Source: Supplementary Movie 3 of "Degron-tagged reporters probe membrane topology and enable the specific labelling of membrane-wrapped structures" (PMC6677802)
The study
The authors attach degrons, short motifs that can direct a protein to ubiquitination and degradation, to fluorescent reporters in C. elegans embryos and mammalian cells, and test whether such reporters help to image particular cells, organelles and membranes.

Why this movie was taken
It compares a histone reporter without and with a degron. Two living C. elegans embryos are shown side by side in greyscale. Left: mCh::H2B, mCherry-tagged histone H2B, which labels chromosomes. Right: ZF1::mCh::H2B, the same reporter with the ZF1 degron from PIE-1, which is recognised by the ubiquitin ligase adaptor ZIF-1. Both start at the two-cell stage. Dotted oval: eggshell. Grey arrowhead: first polar body (1st PB); yellow arrowhead: second polar body (2nd PB). Polar bodies are small cells produced in meiosis. Anterior is to the left. Widefield fluorescence, several planes maximum projected. Clocks in h:mm:ss run from 0:00:00 to about 0:39:39 (left) and 0:39:30 (right). Scale bars 20 µm.

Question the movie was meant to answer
How do the histone signals in embryonic nuclei and polar bodies behave over time with and without the degron, and how easily can the second polar body be followed in each embryo?

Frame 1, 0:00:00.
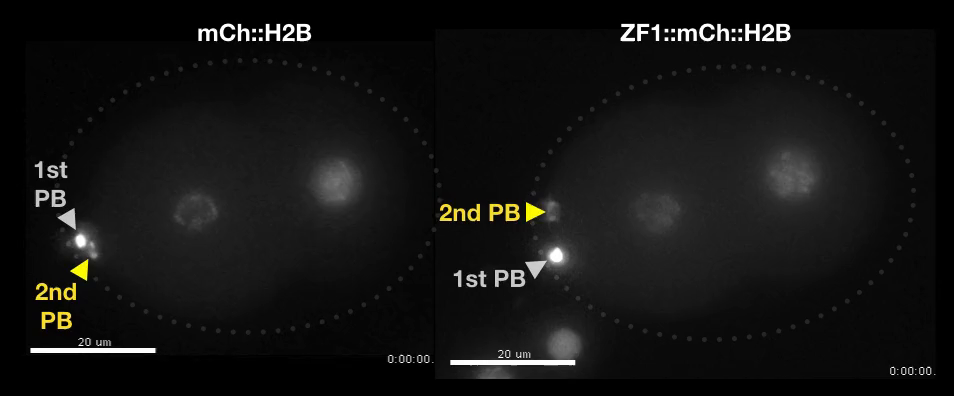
Each embryo has just two cells, anterior AB and posterior P1, and both still carry maternally supplied histone reporter in their chromatin. This matters because the degron has yet to produce an obvious difference: with or without ZF1, both nuclei and both polar bodies are labelled. AB's nucleus is dimmer than P1's in both embryos, so that difference alone cannot be read as degradation. In the control, AB's histone signal forms a beaded rim while P1's fills the nucleus, probably because AB is further into mitotic prophase, its condensing chromosomes lying against the nuclear envelope. AB normally divides before P1.

The polar bodies sit at the anterior end, carrying chromosomes discarded in meiosis. The first is compact and very bright; the second is fainter and close to the embryo surface. From other work, the first is trapped in the eggshell layers, whereas the second borders the embryo and is later engulfed.

Other work also shows that ZIF-1 becomes active in somatic cells from about the four-cell stage, marking ZF1 proteins for proteasomal destruction, while the germline precursor is initially spared. Membranes should shield polar body histone from the embryo's cytosolic machinery. The experiment tests whether ZF1 therefore clears embryonic nuclei selectively, leaving the second polar body easier to follow.

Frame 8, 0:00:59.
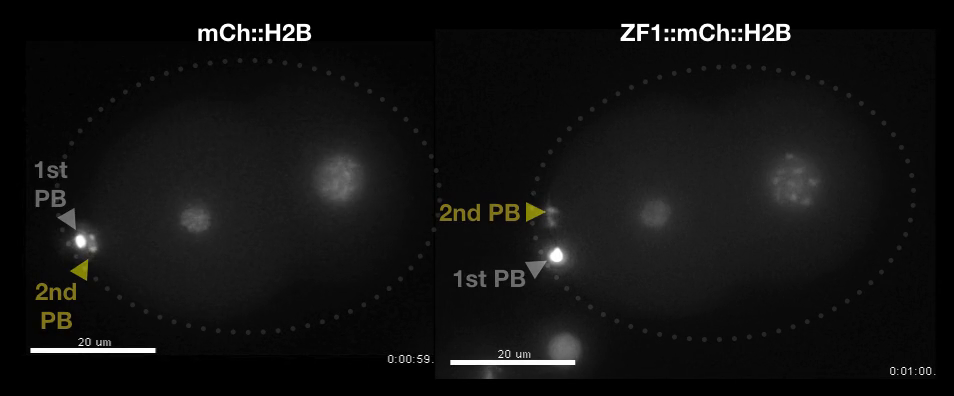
AB enters mitosis ahead of P1 in both embryos, and this drives the change in histone pattern. In the control, AB's chromosomes leave their peripheral rim within about 20 seconds and gather into a smaller, denser cluster by one minute; AB's chromatin in the ZF1 embryo contracts likewise. Nuclear envelope breakdown has probably let spindle microtubules capture and gather the chromosomes, though neither envelope nor microtubules are labelled. A plate seen face-on or tilted could also look like this rounded mass.

P1 is still in prophase: its histone signal resolves into separate clumps across a wide nucleus as chromatin condenses, most clearly in the ZF1 embryo. This supports the earlier reading that AB leads.

AB's signal becomes more concentrated even with ZF1, as expected when chromatin compacts, so there is no sign of degradation yet. Both polar bodies keep their label and stay at the anterior surface, the second still resolving into a few small chromatin spots.

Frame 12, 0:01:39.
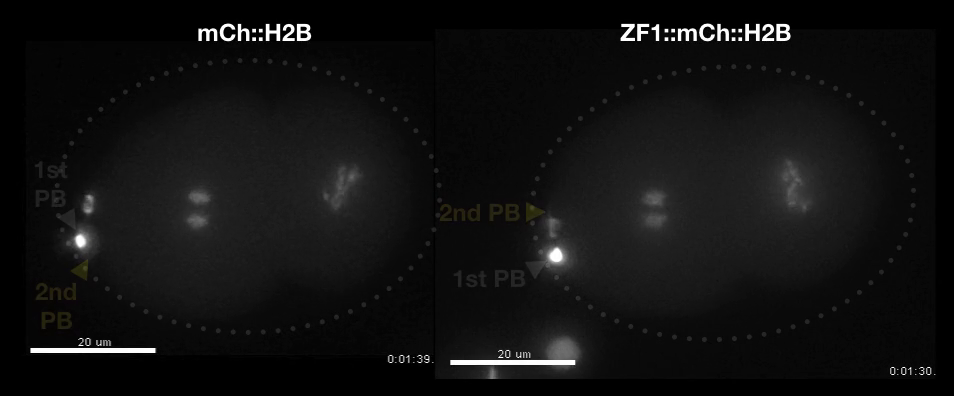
AB has entered anaphase in both embryos: its chromatin mass has split into two sister sets about 4 µm apart, across the long axis of the embryo. In the control the split takes at most 20 seconds, as expected once cohesin is cleaved and the spindle pulls sisters apart. The rounded mass just before was probably a tilted plate that swung into view, since a truly face-on plate would have left its sister sets overlapping.

P1 follows, its scattered chromosomes gathering into a ragged transverse band. Its nuclear envelope has probably broken down, and this alignment suggests a spindle lying along the long axis.

The second polar body moves along AB's surface while the first stays put: about 6 µm away from the first in the control, about 2 µm toward it in the ZF1 embryo. AB's cortical flow during division may carry it. AB, P1 and polar bodies all remain labelled with ZF1, so there is still no visible degron effect.

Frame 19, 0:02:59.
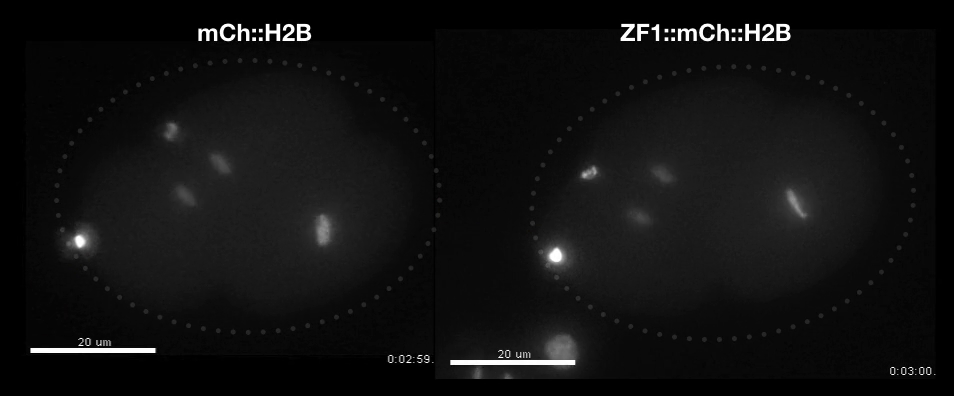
AB is finishing chromosome segregation. Its sister sets move from about 4 to nearly 8 µm apart in both embryos, then dim and broaden, probably as telophase chromatin decondenses. Because this also happens without ZF1, it is not evidence of degradation. P1 remains one step behind: its ragged chromosomes tighten into a narrow metaphase plate, with no anaphase yet.

The AB division axis also skews, by roughly 45° in the control and 30° in the ZF1 embryo, so one daughter set shifts posteriorly. In normal development that daughter becomes ABp. P1's plate is displaced about 7 µm the opposite way in the control, suggesting that the cells are turning within the eggshell.

The second polar body travels about 18 µm in the control and 10 µm with ZF1, staying near AB's division plane and drawing closer to its midzone. Cell turning plus furrow ingression probably carries it, refining the earlier cortical-flow guess. The stationary first polar body fits eggshell anchorage. Both stay labelled.

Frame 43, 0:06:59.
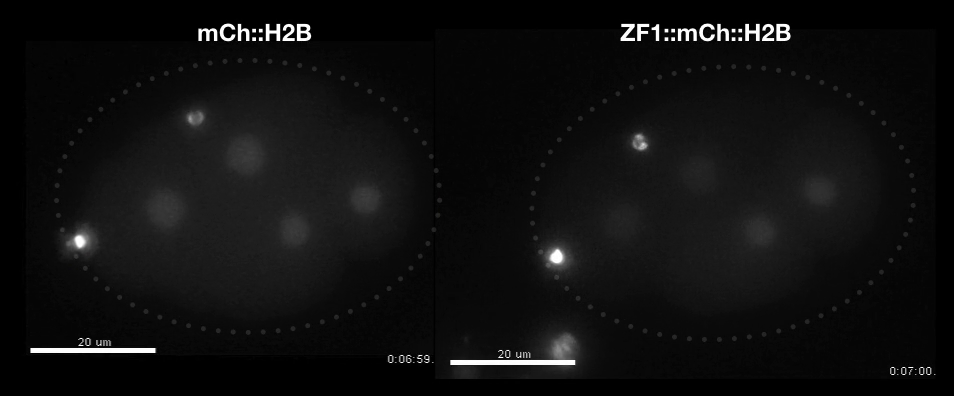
P1 completes its division about two minutes behind AB, producing the four-cell embryo. Its metaphase plate splits by about 3:30, and the sister chromatin sets, now EMS's and P2's by position, reach about 12 µm apart by 7:00 and round up into diffuse interphase nuclei. AB's daughters, ABa and ABp, rebuild theirs earlier.

The first likely degron effect appears: in the control, ABa and ABp nuclei carry slightly more histone signal than EMS's, whereas with ZF1 they carry little more than half as much and nearly sink into the cytoplasm. Chromatin decondensation dims both embryos, so only this extra loss suggests ZIF-1 activity, probably beginning in the AB lineage. EMS, also somatic, does not yet clearly differ from P2.

The second polar body stays bright with ZF1, consistent with membrane shielding. In the control it dips inward, then returns outward, while with ZF1 it mainly travels posteriorly before shifting outward, so furrow ingression alone cannot explain its path. Its chromatin shows as bright lobes around a darker centre in both, probably separate condensed chromosomes rather than a re-formed nucleus.

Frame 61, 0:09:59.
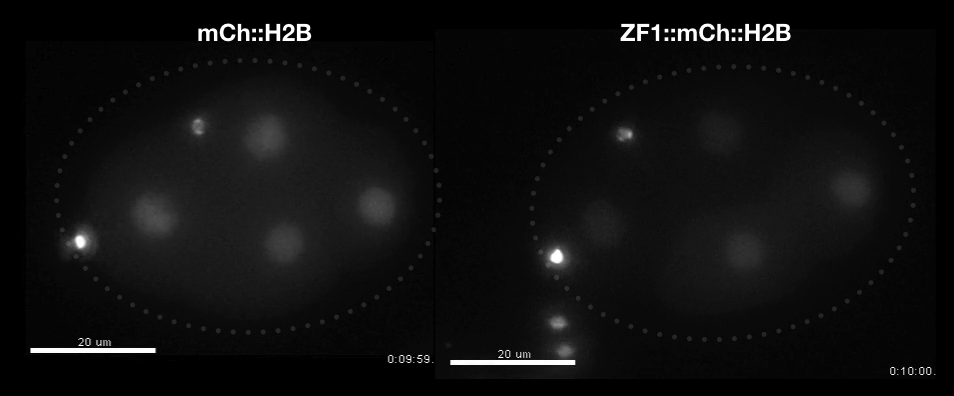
The embryos are in four-cell interphase: the nuclei swell and spread into a wider diamond as the cells settle in the eggshell. In the control, all four nuclei also brighten, probably by importing histone for new chromatin. ABa's texture turns slightly mottled, perhaps early condensation.

With ZF1, ABa and ABp grow too but stay barely above background, so histone loss probably outpaces import. Their surrounding cytoplasm is also darker than that around EMS and P2, a contrast absent from the control. Decondensation alone would not deplete that pool, which strengthens the case for AB-lineage degradation. EMS remains about as visible as P2, so its clearance has not clearly begun. A neighbouring embryo's bright chromosomes align and separate, showing that ZF1-tagged histone is not dim everywhere.

Both second polar bodies stay labelled and move only about 1–3 µm, slower than during division. The control's keeps bright lobes around a darker centre, while with ZF1 one lobe brightens beside a dimmer one. Turning of the small body could do this, and in other work its chromosomes stay condensed until after it has been engulfed [PMC11581207].

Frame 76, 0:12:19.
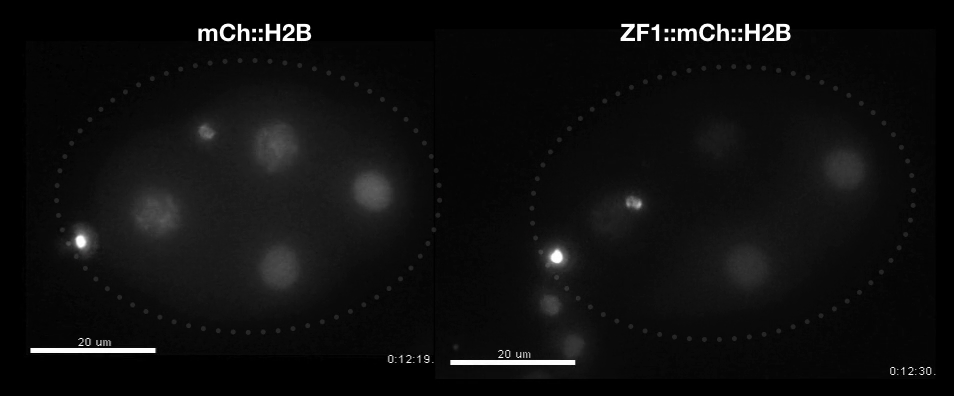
The second polar body with ZF1 abruptly moves inward, which fits engulfment, probably by ABa. It creeps at first, travels about 10 µm between 10:30 and 11:30, then slows beside ABa's nucleus. Sliding across ABa's surface would look similar in this projection, and no membrane is labelled. The timing fits other work, in which AB blastomeres phagocytose this polar body about 5 minutes after the four-cell stage begins [PMC11581207]. Its chromatin stays bright and clumped, so a membrane probably still shields it from degradation. The control's second polar body shifts only 1–2 µm.

In the control, ABa and ABp enter prophase together, their large nuclei turning granular as chromatin condenses, while EMS and P2 brighten but stay smooth. This confirms the earlier hint in ABa and keeps the AB lineage ahead.

With ZF1, ABa and ABp remain too faint to stage reliably, whereas P2 brightens, as expected if the germline spares the reporter. EMS is dimmer than P2, but to a similar degree in the control, so this is not evidence of its clearance.

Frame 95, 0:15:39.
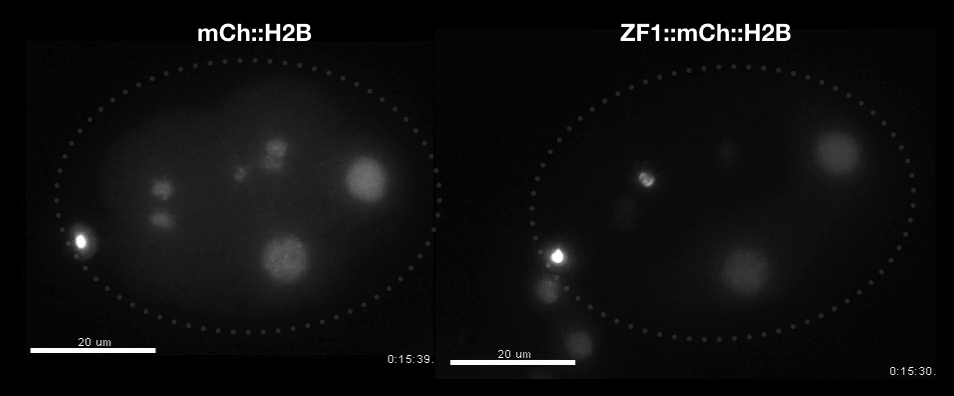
The control's ABa and ABp go through mitosis almost together. Their chromosomes form a beaded shell by 13:00, then dim and contract as the surrounding cytoplasm brightens, probably because envelope breakdown releases unbound nuclear histone. ABa's sisters begin separating by 15:00 and lie about 5 µm apart across the embryo at 15:39; ABp's lie about 2.5 µm apart, either slightly later or tilted.

With ZF1, ABp forms a faint granular shell around 13:00–13:30, then contracts on a similar schedule, so clearing the reporter leaves mitosis running. Anaphase is too faint to confirm.

EMS turns granular in the control, entering prophase while P2 stays smooth. In both embryos EMS's nucleus still brightens and keeps about 70–75% of P2's signal, so its clearance with ZF1 has not visibly begun.

The control's second polar body creeps, then moves about 6 µm inward after 15:00, perhaps with furrowing or engulfment. Its abrupt dimming probably reflects a focus change. With ZF1 it drifts about 4 µm and stays bright, now far outshining the AB-lineage chromatin.

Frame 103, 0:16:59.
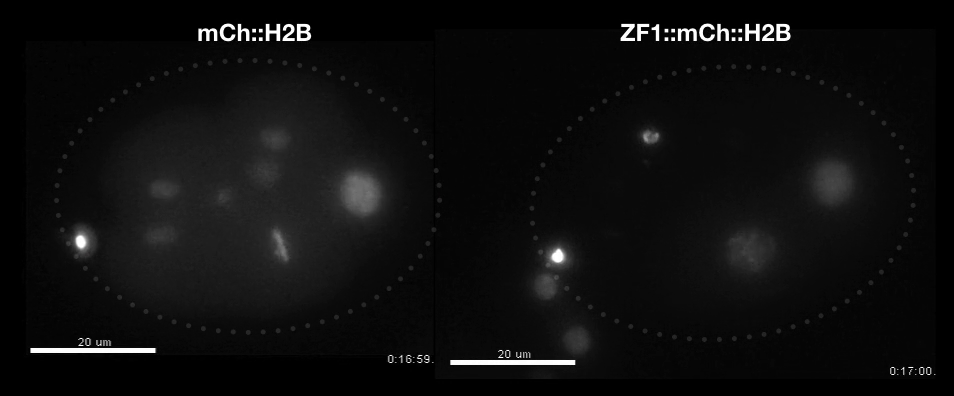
EMS follows the AB lineage into division. In the control, its granular prophase nucleus gives way to scattered chromosomes by 16:20 and a thin plate by 16:59, so envelope breakdown and spindle capture take about a minute. The mostly transverse plate implies a roughly anterior-posterior spindle, which other work attributes to signalling from P2. P2 stays in a large, uncongressed nucleus in both embryos.

The control's ABa and ABp sister sets reach about 7.5 and 5.5 µm apart, dimming in probable telophase. With ZF1, two faint spots in ABa lie about 5 µm apart at 16:00 and nearly 7 µm at 16:30, supporting the anaphase I could not confirm, before AB-lineage chromatin nearly vanishes. EMS coarsens into prophase clumps but remains visible, leaving its clearance unresolved.

With ZF1, the second polar body moves about 7 µm laterally, mostly by 16:00, coinciding with ABa's anaphase; division may carry it. Its bright chromatin opens into a C shape but stays condensed. The control's moves about 5 µm and is now little brighter than neighbouring chromatin, making it easy to confuse.

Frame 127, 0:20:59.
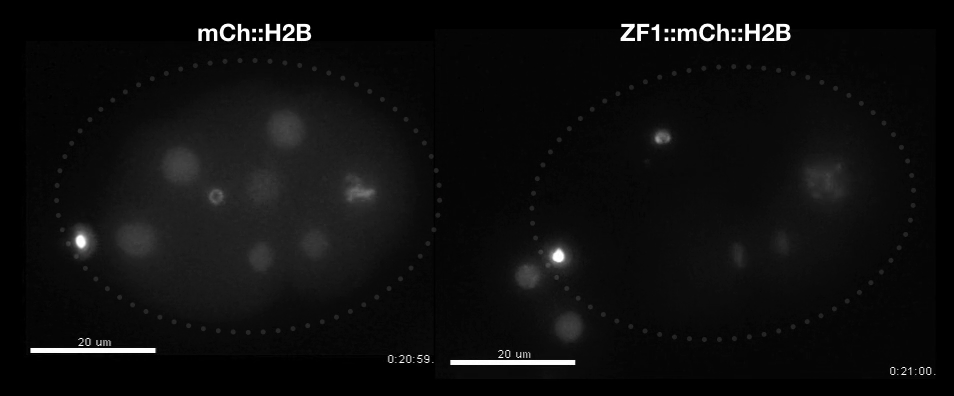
EMS divides and supplies the next two cells, MS anteriorly and E posteriorly by position. In the control, its plate separates by 18:00, and the sister sets reach about 9 µm apart as they round into pale telophase nuclei. With ZF1, EMS runs about a minute later: its plate forms by 18:00, starts splitting by 19:00 and reaches about 7 µm separation.

The control's four AB granddaughters rebuild broad nuclei, but no corresponding nuclei reappear with ZF1. Mitotic dimming cannot explain that lasting loss, so it strongly supports ZIF-1-driven degradation. EMS's ZF1-tagged chromatin also fades, perhaps beginning to clear, though the control's telophase fading leaves this unsettled.

P2 enters mitosis last, its chromosomes resolving and then scattering or gathering, probably after envelope breakdown. They remain clearly labelled with ZF1, as expected for the germline.

The second polar bodies move only about 1–2 µm. The control's signal recovers, supporting the earlier defocus, and its condensed chromatin shows as a ring around a dark centre; with ZF1 it remains the only conspicuous label in the anterior half inside the eggshell.

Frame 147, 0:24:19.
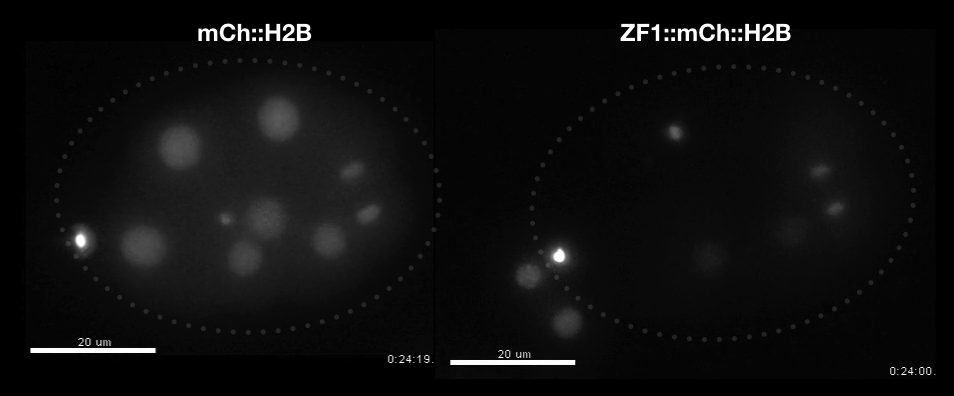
P2 divides four to five minutes after EMS, completing the eight-cell set. In the control its chromosomes align by 22:00, split by 22:39 and reach about 7.5 µm apart; with ZF1 the split comes by 23:00 and reaches about 6.5 µm. By position, the set nearer E is probably P3's, the other C's. With ZF1 both stay similarly labelled, as expected if P2 spared the reporter; C, being somatic, should clear later.

MS and E now settle the question of EMS clearance. In the control their nuclei re-form, swell and brighten, probably importing histone, whereas with ZF1 they re-form broad but barely visible. Telophase fading cannot explain that lasting loss, so degradation has probably reached this lineage, later than AB's.

Both second polar bodies lose their condensed chromosomes. The control's ring fills into an even disc about 2 µm wide by 21:20, and the ZF1 body's lobes blur into an even spot between 22:00 and 23:30. In other work histone disperses this way just after phagolysosomes break the corpse's own membrane, about 10 minutes after engulfment [PMC11581207]; here about 12 minutes have passed since the ZF1 body moved inward. The surrounding phagolysosome membrane probably now shields its histone, which dims by about a quarter but remains conspicuous. The control's drifts about 4 µm toward an AB granddaughter's nucleus and is easily confused with it.

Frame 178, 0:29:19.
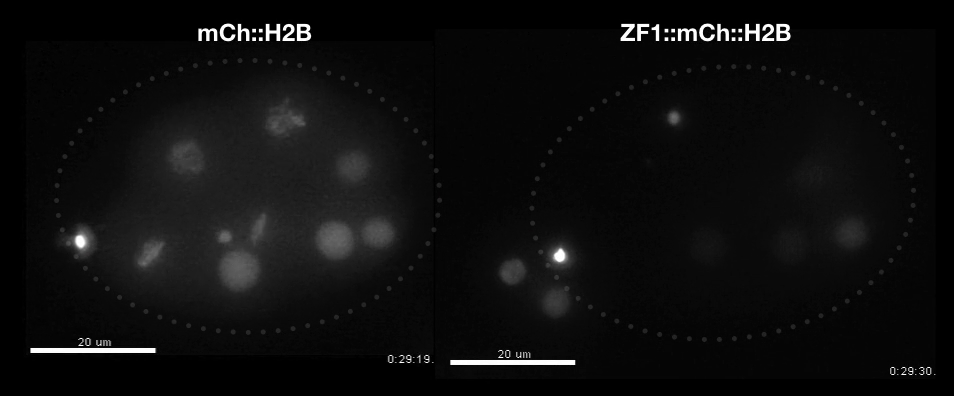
With ZF1, degradation now probably reaches C, the somatic daughter of P2. C's and P3's sister sets start about equally visible and decondense by 26:00, but C then sinks close to background while P3's nucleus stays distinct. In the control, C is also dimmer than P3, yet it swells and brightens, so re-formation alone cannot explain the loss. The sisters' divergence fits ZIF-1 clearing somatic cells while sparing the germline.

The control's four AB granddaughters enter the next mitosis nearly together. Their chromatin turns granular by 27:39; by 28:39 three have loosely scattered chromosomes, probably after envelope breakdown, and the fourth follows within 40 seconds. Two form narrow plates by 29:19, while MS and E stay smooth, growing and brightening. With ZF1, AB-lineage chromatin is too faint to stage.

Both second polar bodies move only 2–3 µm and round up. The control's now lies among mitotic chromosomes and MS's nucleus; with ZF1 it stands alone.

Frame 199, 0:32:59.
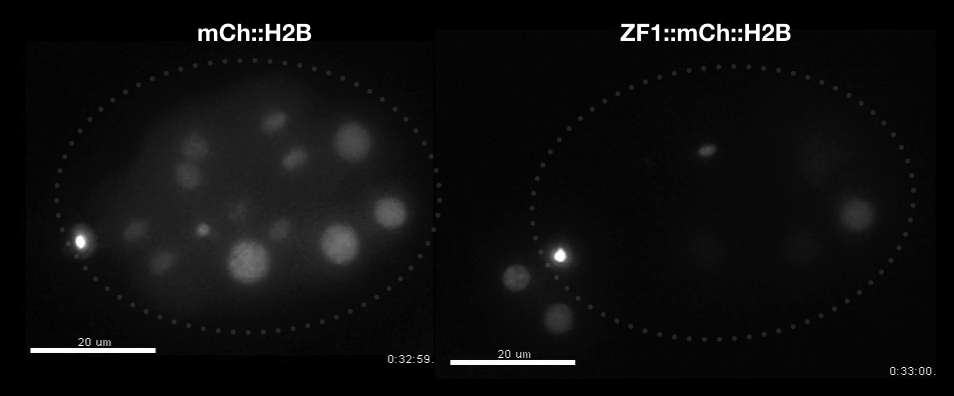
The AB lineage completes another nearly synchronous division round in the control, taking the embryo to about twelve nuclei. Two AB granddaughters separate their sister chromatids by 30:39 and the other two by 31:20. The sets reach about 5–7 µm apart, then blur and dim, probably decondensing in telophase. C, E and P3 stay in interphase, C brightening further, while MS turns granular by 32:59, probably entering prophase ahead of E.

With ZF1, the matching AB chromatin is invisible, MS and E keep fading, and C stays close to background. P3 alone keeps a distinct nucleus, and it brightens, so protection of the reporter still follows the germline.

The second polar body with ZF1 moves about 7 µm, mostly in the first minute, and its even signal elongates, probably as the phagolysosome holding the dispersed histone is stretched. An unseen division of its host or neighbours may push it, as in the previous AB round. The control's drifts about 3.5 µm anteriorly among similarly sized anaphase chromosome sets, where it is easily mistaken for one of them; with ZF1 it has no competitor nearby.

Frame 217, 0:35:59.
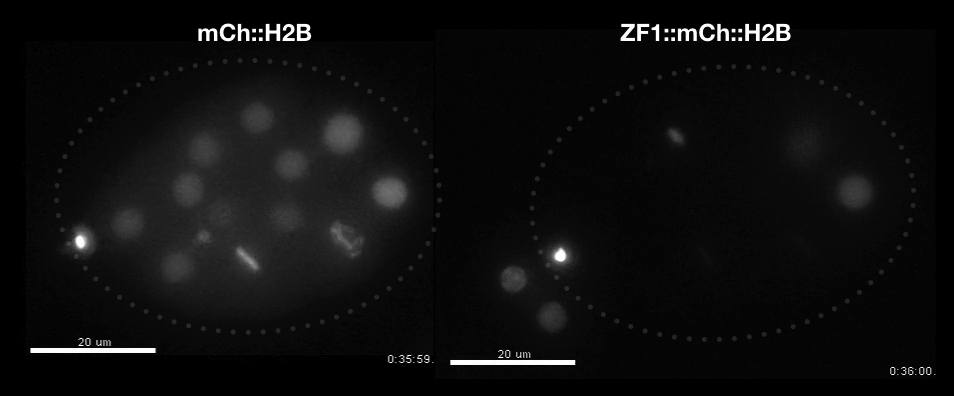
The endoderm and mesoderm precursors now enter mitosis, MS ahead of E. In the control, MS's granular chromatin resolves into separate chromosomes by 34:00, probably around envelope breakdown, and they congress into a thin plate by 35:19. E condenses more slowly and is still gathering a ragged band at 35:59, over a minute behind. The eight AB descendants re-form round nuclei that broaden, while C and P3 remain smooth in interphase.

With ZF1, MS's barely visible nucleus gives way to a faint thin streak by 35:30, probably its metaphase plate, and E's to a fainter band by 36:00, the same order as in the control. Some tagged histone thus survives on chromatin, and mitosis proceeds despite degradation. C becomes slightly more visible, as the control's C also does, so it is probably still importing some histone, but it stays far below P3, the persistently bright germline cell.

The control's second polar body moves only about 1 µm but fades and roughens, nearly disappearing among AB nuclei around 34:40 before partly recovering, so a change in depth is likely. With ZF1 it drifts steadily about 5 µm anteriorly and changes orientation, yet remains easy to follow.

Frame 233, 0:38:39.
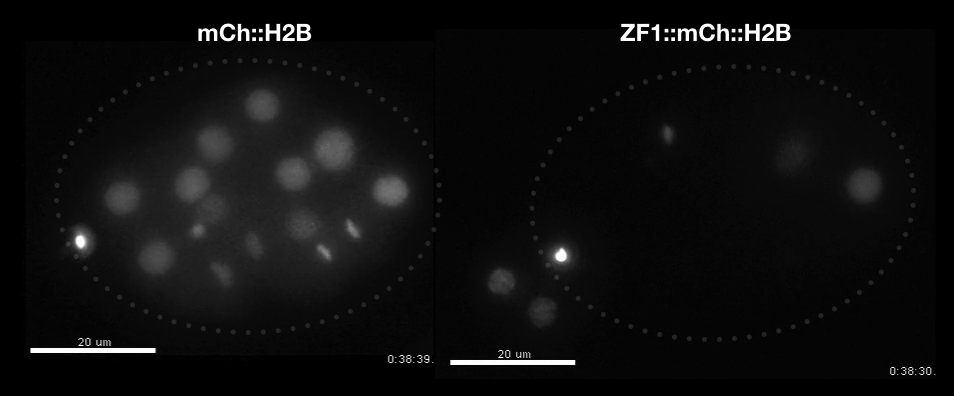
The control's MS and E divide in turn, bringing the embryo to fourteen chromatin sets: eight AB, two MS, two E, C and P3. MS's plate splits by 36:19 and its sister sets reach about 6 µm apart a minute later, then spread slowly to about 7 µm as they blur and dim, probably in telophase. E's ragged band tightens into a plate by 36:40 and splits by 37:39, reaching about 6 µm by 38:39. E thus keeps its lag of over a minute behind MS. The AB nuclei swell and mostly brighten, probably importing histone.

With ZF1, the same divisions are just detectable above background. MS's streak splits by 36:30 and its two faint sets reach about 6 µm apart by 37:30; E's splits by 37:30 and reaches about 5 µm by 38:00, before both fade. Clearing most of the reporter therefore leaves anaphase and the MS-before-E order intact. P3 stays distinct and C faint, so the germline contrast persists.

Both second polar bodies move only about 1 µm. The control's becomes more compact and about as bright as the brighter AB nuclei, so brightness cannot single it out, whereas with ZF1 it turns slightly and remains the only clear label in the anterior half inside the eggshell.

